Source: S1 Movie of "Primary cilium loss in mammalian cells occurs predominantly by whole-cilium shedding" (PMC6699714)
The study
The authors use long-term live confocal imaging of cultured mouse kidney cells (IMCD3, inner medullary collecting duct) to ask by what physical means primary cilia are lost when serum-starved cells are given serum again and re-enter the cell cycle.

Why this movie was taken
It is a serum-starved control, with no serum added back, filmed under the same kind of imaging as the stimulated cells to provide a baseline. Green is SSTR3::GFP, a membrane marker enriched in the ciliary membrane. Red is most likely mCherry-PACT, a centrosome marker used to locate the basal body; the caption does not name it. Apically facing cilia were chosen for analysis. Full confocal stacks (0.5 µm slices) were taken every 90 s for about 12 h and viewed as a 3D rendering; the frames appear to show a side view. Single panel; the printed clock (h:min:s) runs from 0:00:00 to 11:51:00. Scale bar 5 µm. Playback 45 frames per second.

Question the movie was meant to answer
How do the length and appearance of the primary cilium of a serum-starved cell behave over about 12 h of this imaging?

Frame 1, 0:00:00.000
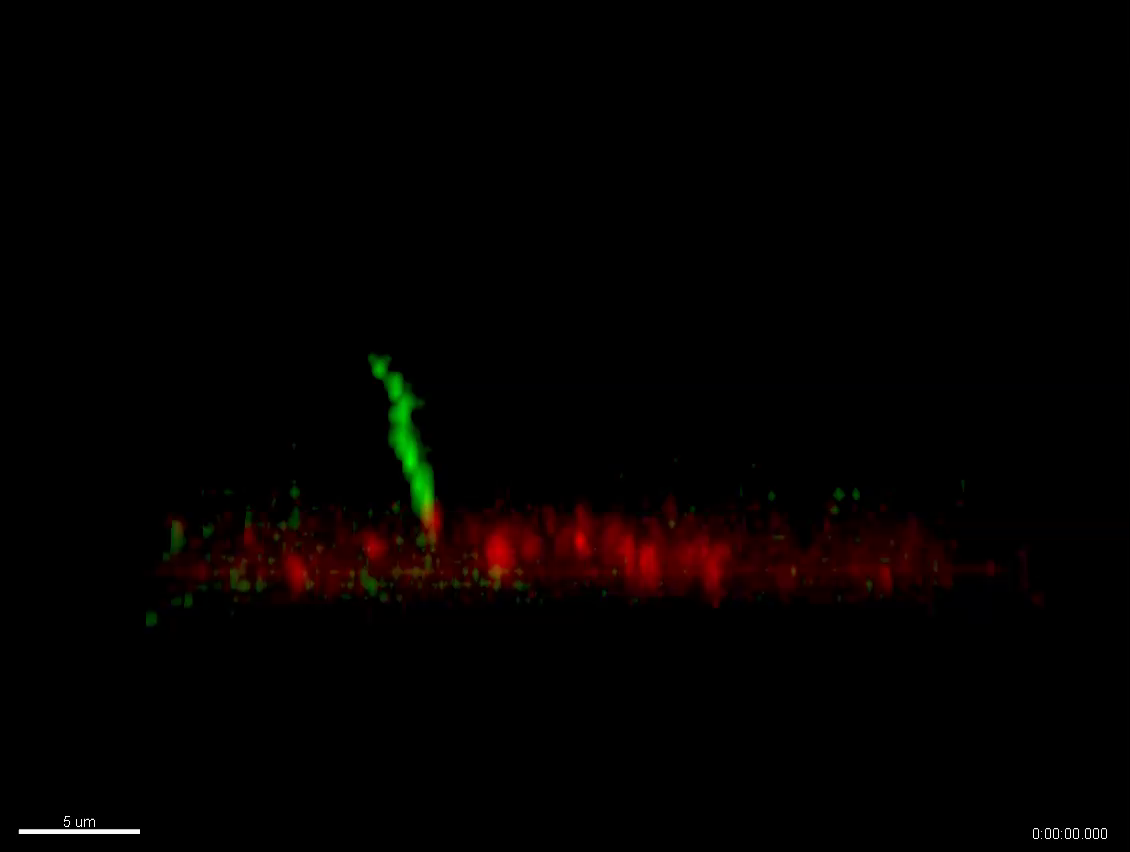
A serum-starved kidney collecting duct cell has left the cell cycle and holds a fully built primary cilium, about 7 µm long by the scale bar, rising from its apical surface into the medium. The cilium is a microtubule axoneme templated by the mother centriole, now serving as basal body, and sheathed in a membrane continuous with the plasma membrane but different in composition. SSTR3::GFP, a somatostatin receptor concentrated in that membrane, fills the shaft from base to tip and is sparse in the cell body, so the barrier and trafficking that keep ciliary receptors enriched appear to be working. At the foot of the shaft sits a small spot of the centrosomal marker, probably mCherry-PACT, where the basal body should be; the other patches in the cell layer are probably cytoplasmic or aggregated marker, or other centrosomes.

In other work, intraflagellar transport continually carries tubulin to the tip and returns turnover products, so steady length reflects balanced assembly and disassembly. Serum tips cells toward cilium loss, by gradual resorption, shedding of the whole cilium, or both. Without serum, this cell tests whether the cilium persists under 12 h of imaging. It now stands intact and slightly tilted; one frame cannot show whether its length is stable.

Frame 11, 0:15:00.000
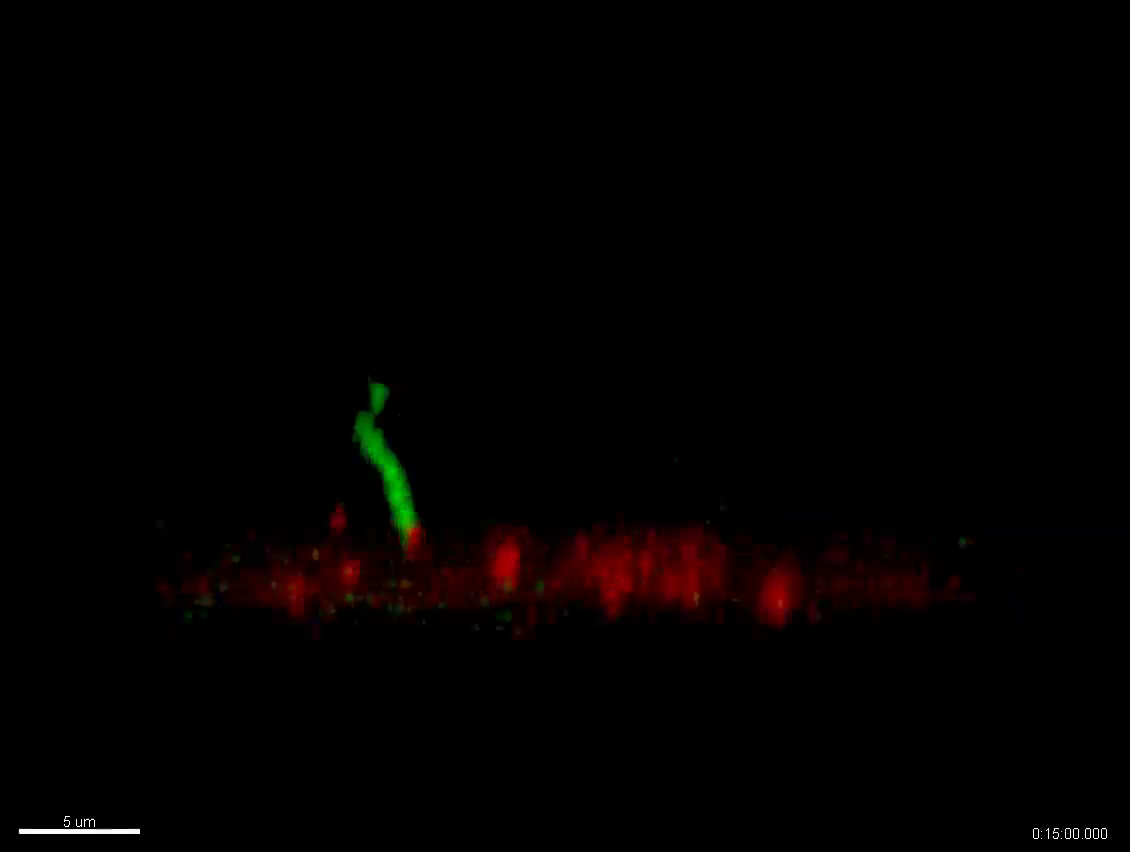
The cilium keeps its length over these 15 minutes while its shaft pivots and bends. Measured along its curve it is still about 7 µm, so there is no sign of net resorption. Its tilt changes back and forth between stacks, and its outer third now kinks sharply back over the straighter lower shaft. Primary cilia generally lack the machinery for active beating, so this is probably passive sway in the medium, perhaps with cortical actin forces jostling the base. The basal body marker stays at its foot, as expected if the axoneme remains anchored.

SSTR3::GFP still fills the shaft and stays sparse in the cell body, so receptor enrichment persists. The narrow neck below the tip could be a membrane constriction preceding tip shedding, but a cilium that sways while slices are collected one after another would look similarly broken. A speck beside the tip at 7.5 min was equally brief and left the cilium no shorter, so shedding is not established.

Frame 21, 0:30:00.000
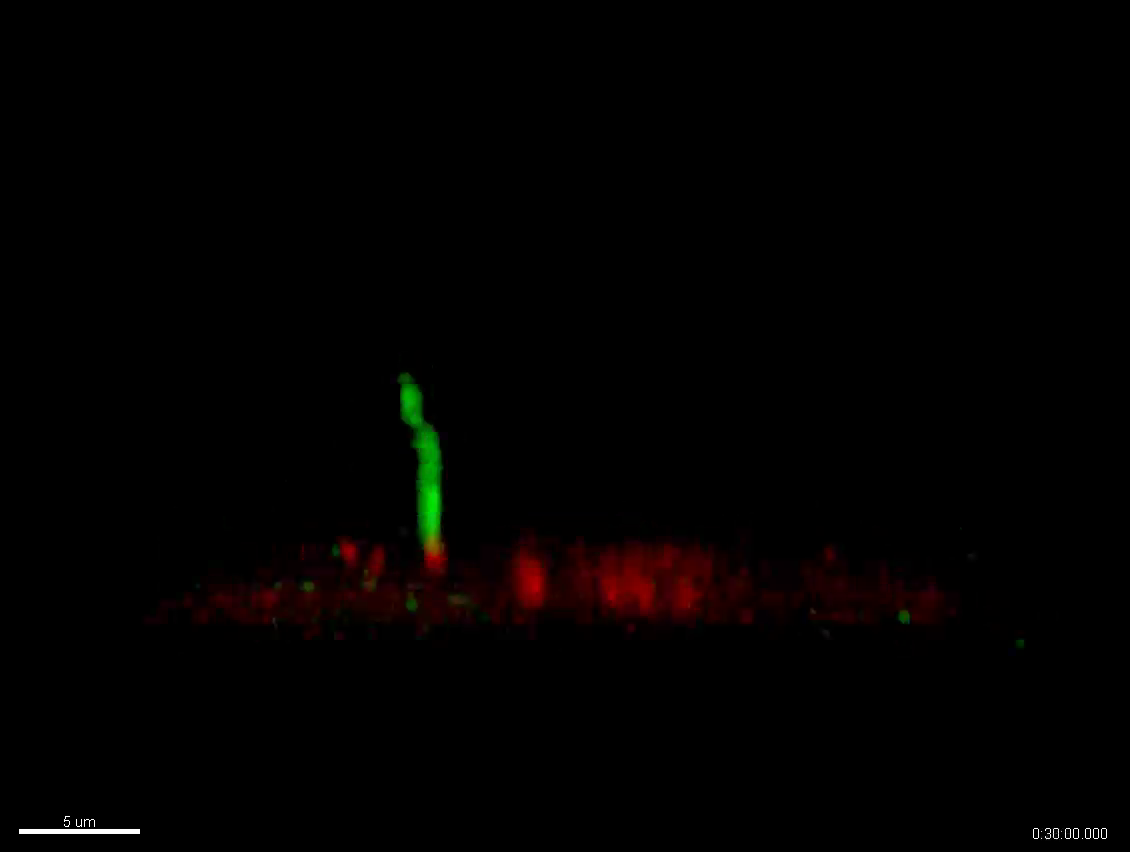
The cilium is still holding its length, at about 7 µm along its curve, so half an hour without serum has brought no net resorption. The shaft swings from a clear lean to nearly upright while the centrosomal marker stays at its foot, consistent with an anchored axoneme pivoting at its base.

The narrow neck seen at 15 min did not lead to loss of the tip: by 18 min the outer part was back in line with the shaft, which weakens the idea of a constriction preceding shedding. A similar step has now returned, again in roughly the outer third. Sway during stack collection could still explain it, but its return to this region may also mean the outer part is more flexible. In other kidney cell cilia, electron microscopy shows that many axonemal microtubules end before the tip, which would make that part bend more easily.

A faint SSTR3::GFP speck just beyond the tip at 25.5 min was gone in the next stack. It could be a tiny released vesicle, but similar specks occur elsewhere.

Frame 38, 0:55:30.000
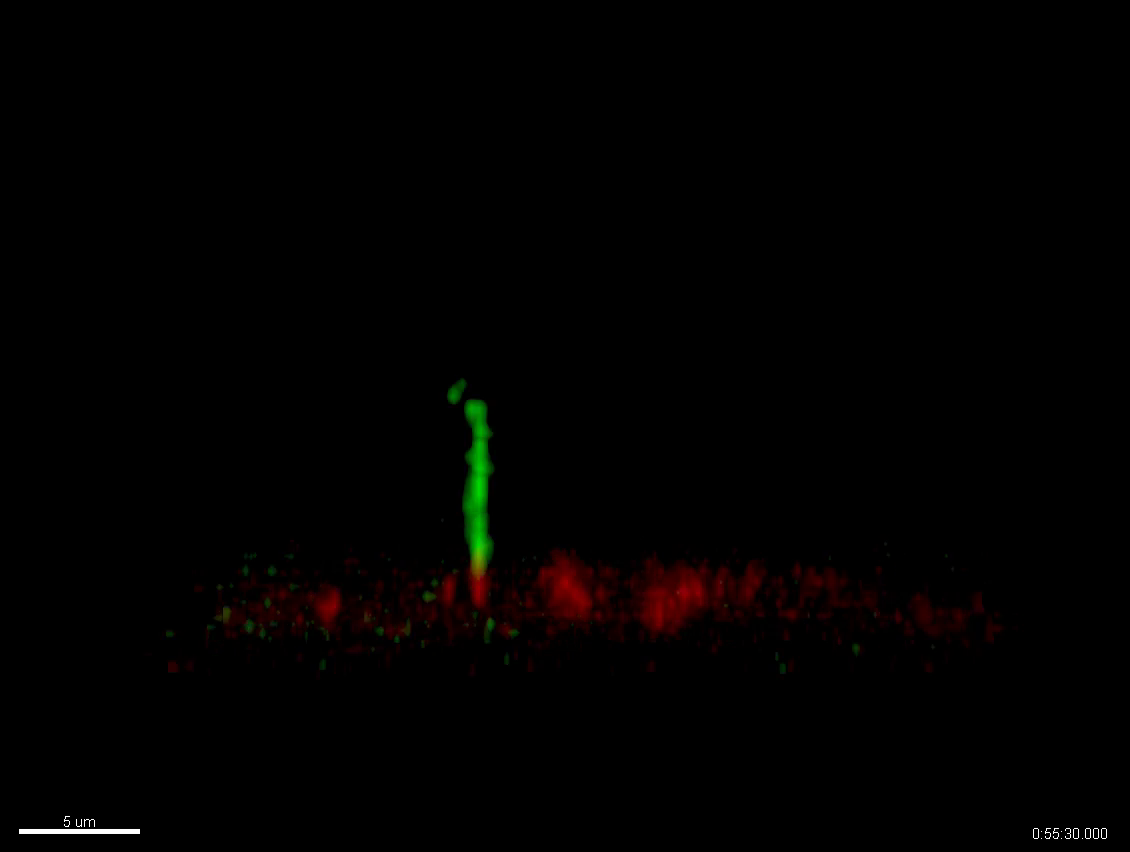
The cilium is still holding its length without serum: its continuous shaft measures about 7 µm, and SSTR3::GFP fills it to the base, so ciliary assembly and receptor retention still look balanced. The shaft leans one way and then the other while the basal body marker stays at its foot, as expected of an anchored axoneme.

The activity is at the tip. The cilium straightened by 34.5 min, then its tip hooked at 39 min, looked forked at 42 min and was nearly in line again by 51 min. At 52.5 min the shaft swung over and its end broke into separate receptor-bearing pieces, yet at 54 min it was one continuous shaft of about 7.2 µm.

Now a piece just under 1 µm long again sits beside the tip, separated by a narrow gap. It is large enough to suggest tip shedding, which in other work is driven by actin and releases small vesicles (PMC11724091). But the rejoining at 54 min shows that such gaps can appear and close within 90 s, so a flexible tip swaying while the slices are collected, or one joined by a dim neck, is the likelier reading. The shaft below is not clearly shorter, so release remains unproven.

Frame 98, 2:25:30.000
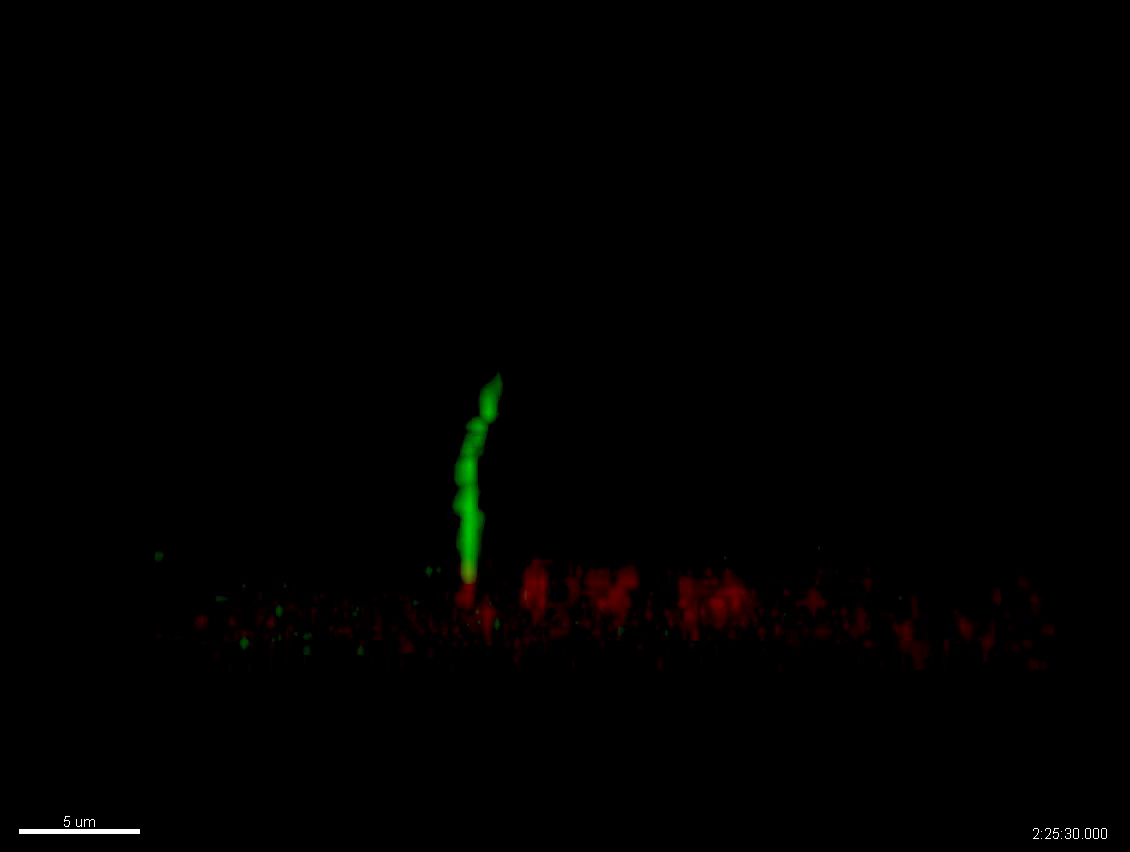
Ninety minutes on, the cilium is intact, with no sign of resorption, and it reads longer. Most stacks from about 1:00 to 2:25 measure 8 to 8.5 µm, and the shaft is about 8.7 µm now, against about 7.3 µm in the first half hour. The separated piece at 55:30 was therefore probably the swaying tip rather than a shed fragment. Because the longer reading lasts for dozens of stacks, growth of about 1 µm is plausible, although a slow change of tilt along the viewing axis could do the same.

The shaft swung nearly 50 degrees one way at 1:43:30, then the other, with the centrosomal marker at its foot. The outer part still bends most, supporting a more flexible distal axoneme. SSTR3::GFP stays concentrated in the shaft. The foot moves about 4 µm one way and back, and neighbouring marker patches move with it, so this is mostly field drift or movement of the whole layer.

A neighbour's cilium with its own basal body spot appears as a sliver at 1:04:30 and is full length by 1:13:30. It then vanishes at 1:43:30, returns at 1:49:30, is a stub at 1:55:30, and at 1:58:30 shows only an upper piece without its base before disappearing. Loss and return within minutes fit a cilium crossing the edge of the imaged volume, not disassembly, and show that this edge can cut a cilium short.

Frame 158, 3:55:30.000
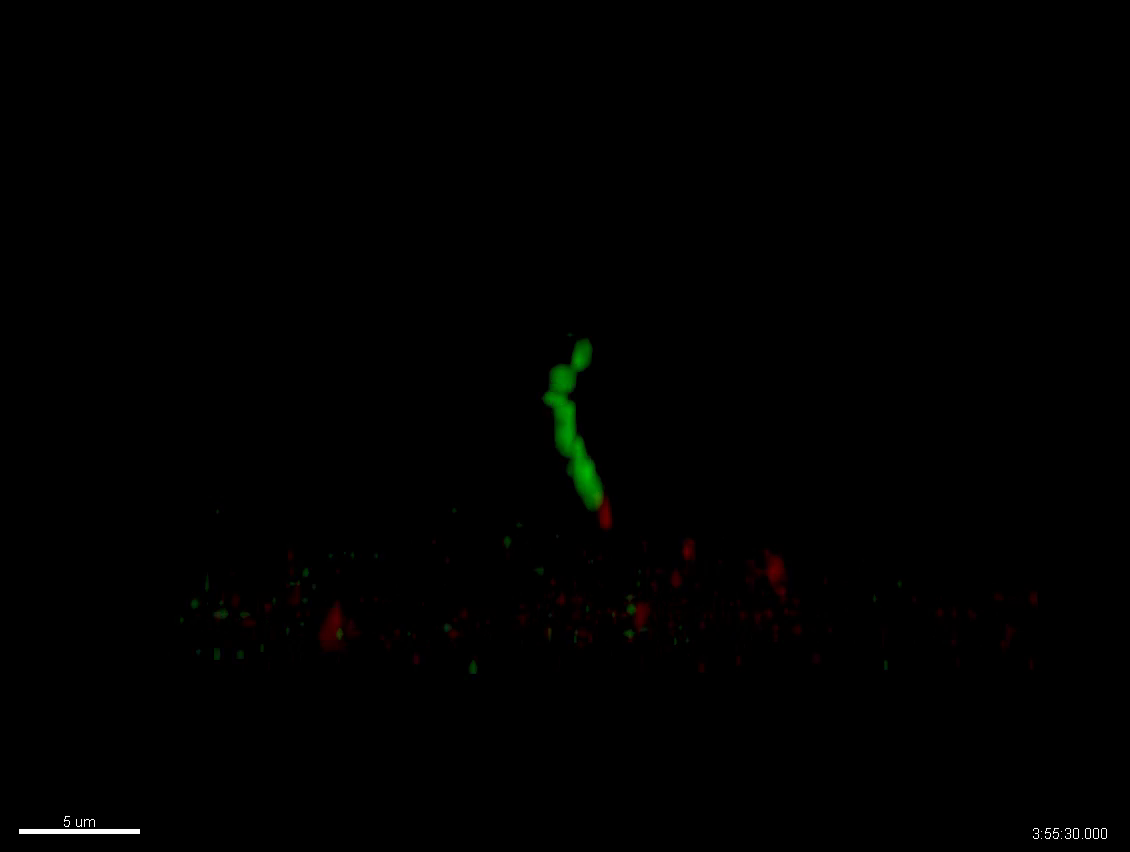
The starved cell still has its cilium, and the main change is at the base. Over the last hour the basal body moved about 7 µm sideways, toward neighbouring marker patches that did not travel with it, so the cell or its apical surface is probably moving within the layer. Then, mostly after 3:49:30, it rose about 2.5 µm above its earlier level while other patches stayed lower. The centrosomal marker moved with the shaft and remains at its foot, which argues against a cilium severed above its basal body. The apical surface probably bulged upward as the cell thickened or contracted; loosening from the layer or tilting could also contribute, since neither plasma membrane nor cell borders are labelled.

Length typically reads 7 to 7.5 µm since 3:00 and is about 7.5 µm now, against 8 to 8.5 µm earlier, so the cilium may have lost about 1 µm. Brief lower readings, 5.2 µm at 2:56 and 4.8 µm at 3:37:30 with the shaft tipped over, recovered within minutes and are too fast for disassembly and regrowth. SSTR3::GFP remains concentrated along the shaft. The hooked, nearly separate tip resembles earlier shapes that resolved, so it is not yet evidence of shedding.

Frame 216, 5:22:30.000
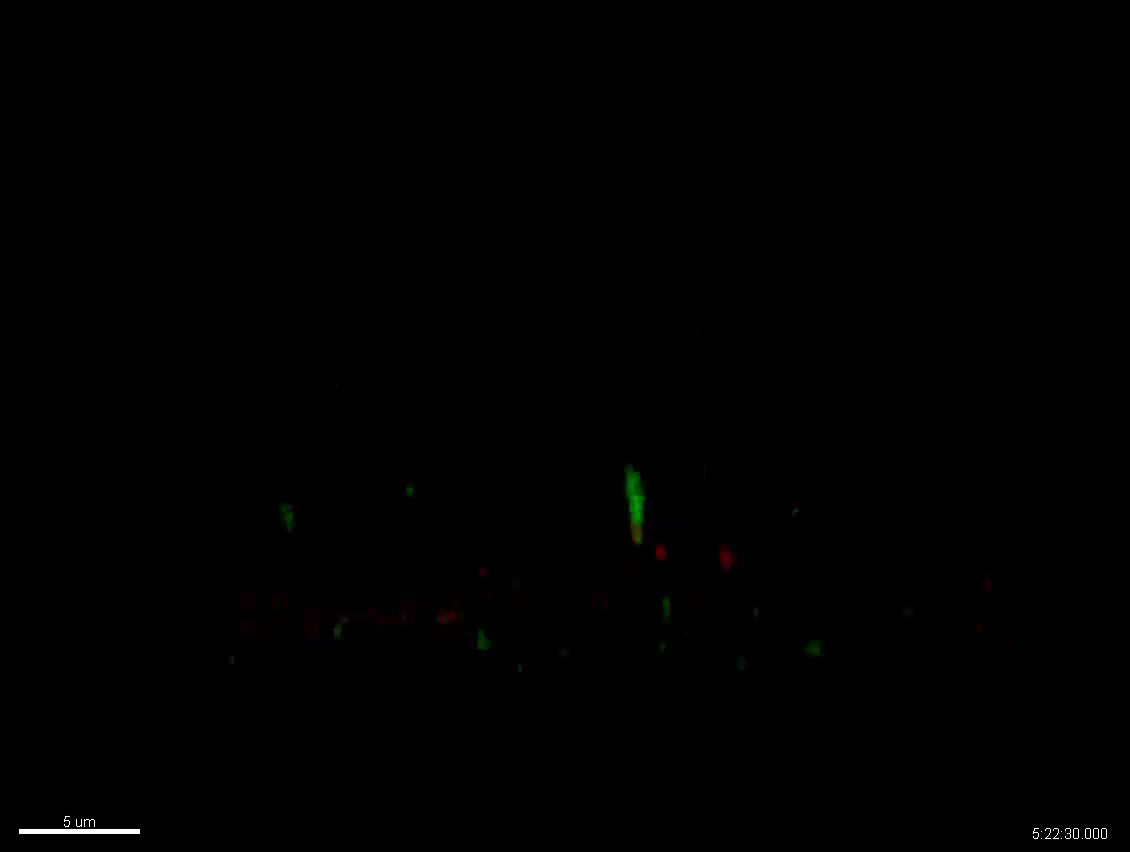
The cell first lifts and lays its cilium over, and the cilium then reads progressively shorter, though how much is real loss is uncertain. The basal body climbs to about 5.5 µm above its level of 3:46 by 4:04:30, then sinks by 4:24 to about 1.5 to 2 µm above it, while travelling 7 µm sideways and back toward where it had been. Over the same half hour the shaft leans 45 to 85 degrees, nearly flat, with the centrosomal marker at its foot when visible. The cell is probably rounding, contracting or crawling; imaging stress or spontaneous cell-cycle re-entry could explain this, but neither is shown.

The SSTR3::GFP shaft reads about 6 to 6.5 µm at 4:10:30, 5 at 4:39:00 and 4 to 5 around 4:54:00, and is about 3.2 µm and upright now. Gradual resorption would give such a trend, but the average of about 3 µm/h is some ten times the rate in a similar IMCD3 line even after serum (0.29 µm/h, PMC12324684). The readings also jump: about 6 µm at 5:04:30, 3.2 at 5:07:30, 4.9 at 5:09:00, 2.6 at 5:16:30 and 4.2 at 5:18:00. Rises of over 1.5 µm in 90 s cannot be growth, so lean along the viewing axis or a tip beyond the imaged volume must hide part of the shaft. Both markers also dimmed together within 90 s at 3:57:00, suggesting poorer detection. No large piece is released.

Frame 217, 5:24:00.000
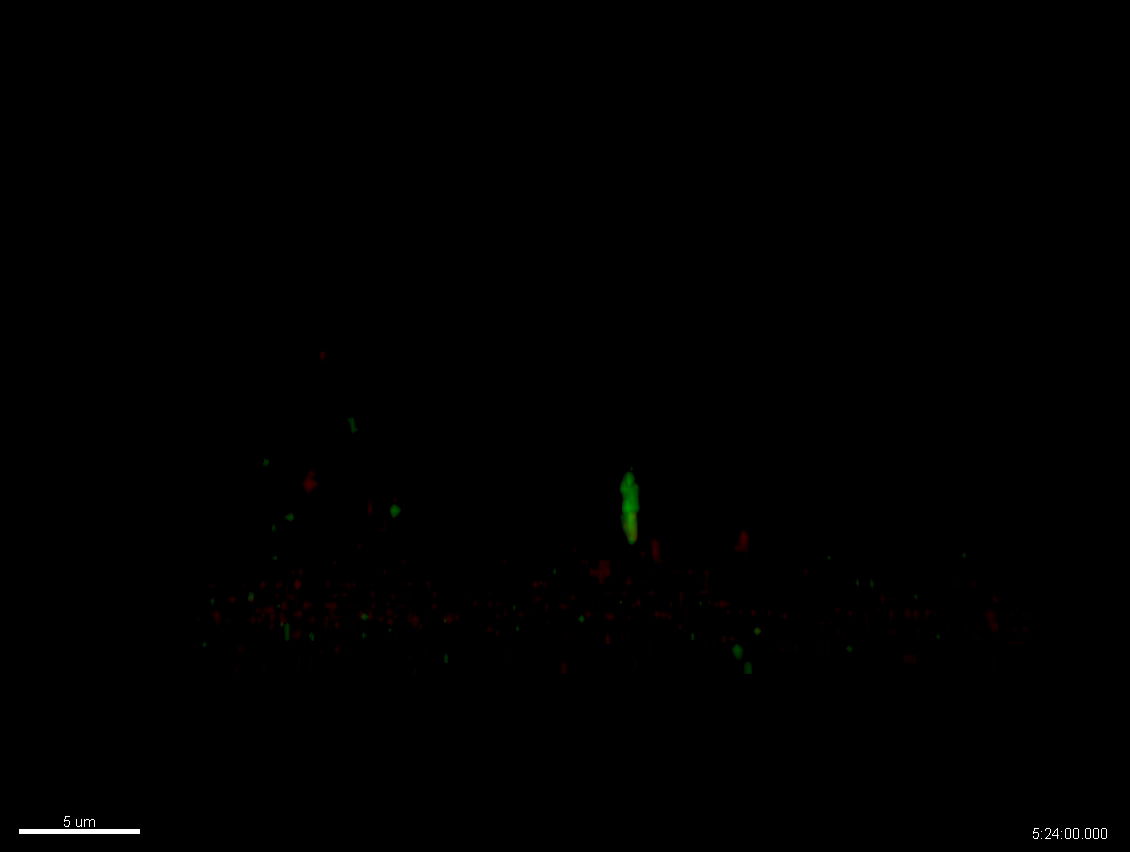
The cilium has not visibly changed over these 90 s: the SSTR3::GFP shaft is still about 3 µm long and upright. At the earlier average of about 3 µm/h, resorption would remove only about 0.1 µm in this time, too little to measure, so this interval cannot tell a pause from continuing slow disassembly.

Even when brightened, the shaft shows no dim outer continuation. That weakens the idea that fading merely hid the tip, though a lean along the viewing axis, or an outer part beyond the imaged volume, could still hide length. The centrosomal marker remains at the foot and overlaps more of the lower shaft, more likely from blur or tilt than from centrosomal protein moving into the cilium. The shaft itself is no dimmer, while faint specks, mainly of the centrosomal marker, roughly double in number. They probably reflect noise rather than marker redistribution or shed ciliary vesicles.

